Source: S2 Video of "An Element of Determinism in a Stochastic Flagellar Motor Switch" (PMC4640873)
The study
The authors film freely swimming Vibrio alginolyticus, strain YM4 (Pof+ Laf−), which has a single polar flagellum. Counter-clockwise motor rotation pushes the cell body (forward swimming); clockwise rotation pulls it (backward swimming). They infer the motor state from cell movement and measure how long each state lasts.

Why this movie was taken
It is one of four short example clips showing how motor state is read from cell position and orientation in successive frames. Cells swim in a 10 µm deep chamber, filmed with a 60× objective and an EM-CCD camera at 30 frames per second (about 33 ms per frame). No fluorescent marker is described; the flagellum is not labelled. Original camera pixels are 0.25 µm; the clip looks like an enlarged crop, so its exact scale is unsure. The medium for this clip is not stated. Single panel, 10 frames, no printed clock or scale bar.

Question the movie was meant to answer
How do a cell's position and orientation change from frame to frame, and how precisely can a change in motor rotation be timed from them?

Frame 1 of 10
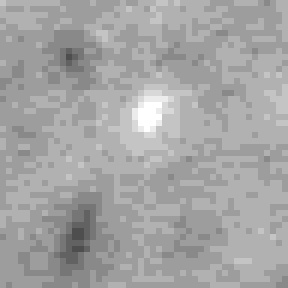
The subject is a single *Vibrio alginolyticus* cell driven by one flagellum at one pole. From other work, sodium ions flowing through the PomA/PomB stators turn the rotor, and binding of phosphorylated CheY to the rotor's switch complex triggers clockwise rotation (PMC7505661). The filament is a left-handed helix, so counter-clockwise rotation pushes the body forward and clockwise rotation pulls it backward, almost along the same line. When the motor returns to counter-clockwise, the flexible hook is known to buckle under compression, typically within about 10 ms, producing a "flick" that reorients the cell (PMC8478464). A reversal of travel and a turn of the body can therefore be separate outcomes of the same motor switch, and the 33 ms frames test how closely each can be timed.

Here the most likely cell is the elongated dark rod, about 2.5 µm long and 1 µm wide if each block is an original camera pixel, which suits a *Vibrio* body lying nearly flat with a well-defined long axis. The compact bright spot and the smaller dark patch lack that rod shape and could be out-of-focus cells, debris or background-subtraction imprints. The flagellum is invisible, so neither the flagellated pole nor the motor's direction can be read yet; both need displacement over later frames.

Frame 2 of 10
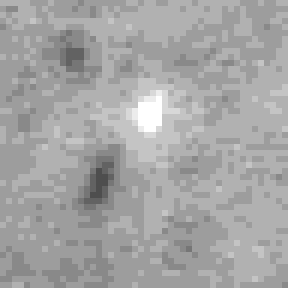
The motor is driving the cell along its own long axis: the rod advances about one body length toward the bright object, which stays put and so is probably a stuck cell or debris, as is the smaller dark patch. If each block is a 0.25 µm camera pixel, the cell covers roughly 2.5 µm in 33 ms, or about 75 µm/s, which is plausible for sodium-driven *Vibrio* swimming and far too directed for Brownian drift. Its axis lies within a few degrees of its path. At this size viscosity stops a bacterium almost instantly without thrust, so its motor must have been turning during this interval, probably through many revolutions.

Axial travel fits either counter-clockwise pushing or clockwise pulling. With the flagellum unseen, one step cannot tell which pole leads; a later reversal or flick could. No turn or reversal is evident yet.

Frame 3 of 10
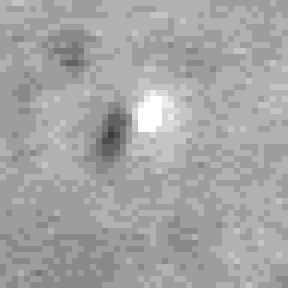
The motor has most likely kept turning in the same direction, because the cell makes a second step along nearly the same line. It advances about 2 µm in 33 ms, or roughly 60 µm/s if each block is a 0.25 µm camera pixel. Its long axis stays within a few degrees of the path, so there is no sign of a flick, and thrust is still directed along the body.

This step looks slightly shorter than the last, but a difference of one or two pixels in a blurred cell is too small to call slowing. Each step is a net displacement: a full frame spent reversed would be obvious, while a switch and return lasting a few milliseconds would only shorten the step slightly and could go unnoticed.

The cell is now passing beside the bright object without visible deflection, so contact is unlikely, though they may lie at different depths. Pushing and pulling remain indistinguishable.

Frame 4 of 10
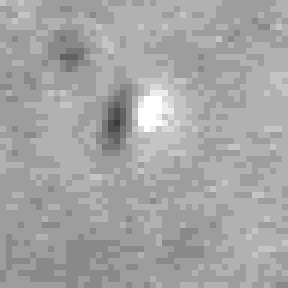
The cell loses most of its net thrust in this interval. The body still shifts the same way along nearly the same line, but by only about 0.6 µm, or 17 µm/s, roughly a quarter to a third of each earlier step and well beyond the one- or two-pixel uncertainty. Because a bacterium does not coast, so short a step means the motor slowed, paused or reversed for part of the interval, or that something now resists the body.

Net displacement alone cannot separate these. If the cell swam equally fast both ways, advancing for about 20 ms and backing up for about 12 ms would leave this small gain, but so would uniform swimming at a quarter of the speed, or drag from the nearby bright object. The next step should help: continued backward travel would indicate a switch, renewed advance a temporary loss of drive.

The body's projected length barely changes, which argues against a steep tilt. Its axis rotates by perhaps 5–10°, so it now lies slightly oblique to its path; that could be wobble of the rotating body or contact, and it is far smaller than a typical flick of around 90° (PMC8478464).

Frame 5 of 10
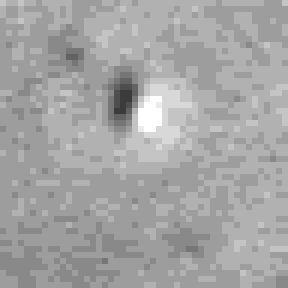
The motor is still giving net thrust in its starting direction, but weakly. The cell gains about another 1 µm along the original path, drawing past the bright object, which averages about 30 µm/s if each block is a 0.25 µm camera pixel. That is somewhat more than the previous step but still less than half the early ones, so reduced drive has now lasted two intervals.

A slowly turning motor, or repeated brief switches and returns, could explain both short steps. A single switch late in this interval could clip this step, but would leave the shortfall in frame 4 unexplained. Comparable slow spells, averaging about 0.12 s and without a change of direction, are known in swimming *V. cholerae* (PMC8478464), although those cells never fully stopped. Extra drag from the nearby object, or swimming partly out of the focal plane, remains possible.

The body looks darker and more compact, perhaps because it moved less during exposure or came into better focus. Its axis turns by only a few degrees at most, so no flick is evident and the rotation sense remains unresolved.

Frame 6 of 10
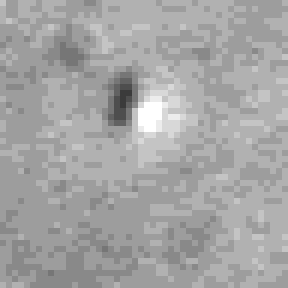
The cell has made almost no net progress: its body lies within about one pixel of its previous position, roughly 0.25 µm or less, against 2 to 2.5 µm in the early steps. That is no more than Brownian jitter or measurement error could produce, so thrust averaged over the interval was close to zero.

A motor switch near mid-interval would do this, with about 17 ms of advance cancelled by a similar retreat at equal speed. A stopped or very slow motor, or a cell held by the nearby object or the chamber wall, fits as well. The short steps in frames 4 and 5 favour slowing or hindrance over one clean switch. The body stays sharp and equally long, which makes swimming in depth a poor explanation.

The long axis turns by a few degrees at most, within pixel error, so no flick is visible. A full backward step next would support reversal; continued standstill would favour a pause or attachment.

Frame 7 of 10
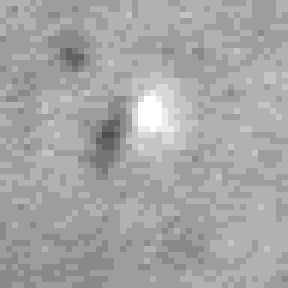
The motor has now reversed: the cell backs away almost along its incoming line, covering about 1.5–1.8 µm in 33 ms, or roughly 45–55 µm/s if each block is a 0.25 µm camera pixel. Frame 6's standstill now looks like the turnaround rather than attachment. The cell also looks fainter and stretched along its path, as expected when it swims during the exposure.

This step is a little shorter than the early ones, so the cell was already backing for most of the interval. At its early approach speed it would have needed about 20–30 ms to cover this distance, which puts the start of full backward drive within roughly 10 ms of frame 6; a motor that picked up speed gradually could have started sooner. The short steps in frames 4 and 5 came before this turnaround, as slow drive or hindrance.

The axis swings back by about 5–10°, close to measurement error, returning to roughly its orientation on approach, so no large flick is visible. That tentatively favours counter-clockwise to clockwise, meaning pushing then pulling, with the flagellated pole now leading. A large turn in the next frame would weaken this.

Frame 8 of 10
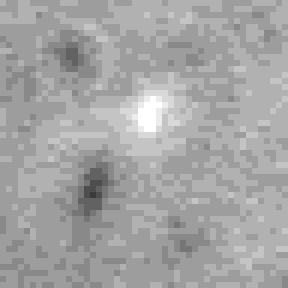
The motor is holding its new direction: the cell makes a second backward step of about 2.1 µm in 33 ms, roughly 63 µm/s if each block is a 0.25 µm camera pixel. This confirms the reversal. Matching the early approach speed within error, the cell shows no lasting loss of thrust, so the short steps in frames 4 and 5 were temporary. Because it also left the bright object faster than it last approached it, simple drag from that object looks less likely, though hesitation in the motor remains a guess.

The long axis stays within a few degrees of both the path and its previous orientation, so no flick has followed. In other studies the flick comes within about 10 ms of the return to forward swimming (PMC8478464), while roughly 70 ms have passed since the turnaround. That strengthens counter-clockwise to clockwise, with the unseen flagellum probably now pulling from the leading pole, although not every switch to pushing need give a large visible turn.

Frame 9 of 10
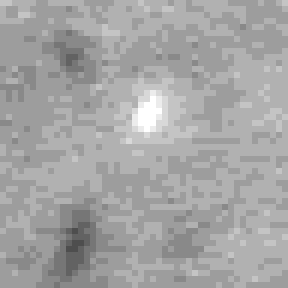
The motor keeps turning in its reversed direction for a third full interval, so this is a sustained backing run. The cell retreats another 2.3–2.5 µm in 33 ms, about 70–75 µm/s if each block is a 0.25 µm camera pixel. The first backward step was the shortest, at 1.5–1.8 µm, and the two since then are about 2.1–2.5 µm, so drive recovered to the approach speed within one or two frames; any further rise lies within error. The body also looks longer and smeared along its path, as expected from swimming during the exposure.

The long axis still points along the path within a few degrees. With no flick about 100 ms after the turnaround, counter-clockwise to clockwise, pulling by the unseen flagellum, remains the likelier reading.

Extending the backward steps back in time puts the cell at its furthest point close to frame 6. The forward steps cannot be extended the same way, because the cell had already slowed in frames 4 and 5, so the switch is best placed somewhere between frames 5 and 6 or just after.

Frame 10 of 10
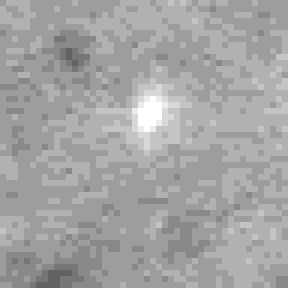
The motor most likely keeps driving the cell backward for a fourth interval, carrying it partly out of view. Its trailing end retreats by roughly 2.5 µm, or about 75 µm/s if each block is a 0.25 µm camera pixel, close to the previous step. With the leading end cut off, this is less certain than the earlier steps, but thrust has clearly not lapsed.

The visible remnant looks broader and perhaps more oblique than the body did before. That could be a modest turn, but too little of the cell remains to measure its axis, so a late flick can be neither claimed nor excluded.

Overall, the cell advanced, stalled and backed out without a large turn at the reversal. Counter-clockwise pushing followed by clockwise pulling remains the likelier, though inferred, sequence. Position brackets the switch to about one frame around frame 6; finer timing would require steady speed, which the unexplained slowing in frames 4 and 5 undermines.

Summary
Sodium ions flowing through the stators turn the single polar motor of *Vibrio*; counter-clockwise rotation pushes the body and clockwise rotation pulls it. Viscosity stops a cell almost instantly, so displacement reports thrust nearly in real time. All distances assume one block is a 0.25 µm camera pixel.

From 0 to 67 ms (frames 1–3) the cell advanced along its long axis at roughly 55–75 µm/s. From 67 to 167 ms (frames 3–6) it gained only about 1.5 µm in total and came to a near standstill beside a stationary bright object. It then backed out along nearly the same line, at about 45–55 µm/s in the first interval and 60–75 µm/s afterwards, until it was partly out of view at 300 ms (frame 10). Its axis tilted by about 10° during the stall and returned to its approach orientation as it left. Flicks are known to follow the return to counter-clockwise (PMC8478464), so their apparent absence favours pushing then pulling. The paper's companion clips agree: two cells captioned clockwise to counter-clockwise turn by more than 50° around the reversal, while one captioned counter-clockwise to clockwise backs out with its axis nearly unchanged at the turnaround. The flagellum was never seen, so this is inferred.

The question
The movie answers this partly. Position shows the reversal clearly: the cell advances in frames 1–3, creeps forward in frames 4 and 5, barely moves between frames 5 and 6, and retreats from frame 7. Orientation stays nearly constant through frame 9, so position alone dates this switch, while the lack of a turn helps suggest its sense.

The reversal of travel falls near frame 6, with an uncertainty of about one frame (33 ms). One pixel equals about 4 ms of swimming at full speed, so interpolation could be finer if speed were constant. It was not: extending the fast advance and retreat puts their crossing near frame 5, about 2.5–3 µm beyond the furthest point reached. If the slow advance belongs to the switch itself, the whole changeover took about 100 ms and has no single instant to time. Frame 10 is too cropped to exclude a late turn.

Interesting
1. The cell lost net thrust for about 100 ms before backing away (frames 3–6). In the companion clip of a fast counter-clockwise to clockwise reversal, the cell keeps nearly full steps until a single shortened one, so this slowing is not a feature of every reversal. The motor may have slowed, paused or briefly switched and returned; contact with the object or wall could also hinder it. *V. cholerae* shows slow spells averaging 0.12 s during runs, but without stopping (PMC8478464), and a model of the *E. coli* switch ring predicts switch times averaging about 60 ms with a wide spread (PMC3359969). The shortfall is fairly certain, its cause is not. Filming labelled filaments at 500 frames per second or more, in cells far from obstacles, would separate these.

2. The slowing was lopsided: thrust faded over about three frames but came back within one or two. Fast recovery suggests, as a guess, that the stators stayed engaged; any further rise in backing speed is only one or two pixels and may be noise. Averaging many reversals aligned on the switch, with rotation measured directly, would test it.

3. The remnant in frame 10 is broader than the same end of the cell appears in earlier frames, while the path stays straight through frame 9. This could be the start of wall-induced curvature, known to be stronger in backward swimming near surfaces (PMC8478464) and hinted at by a gradual turn of the backing cell in the companion fast clip, or a late turn. My confidence is low because the cell is cropped. A wider field, depth tracking and a deeper chamber would distinguish them.

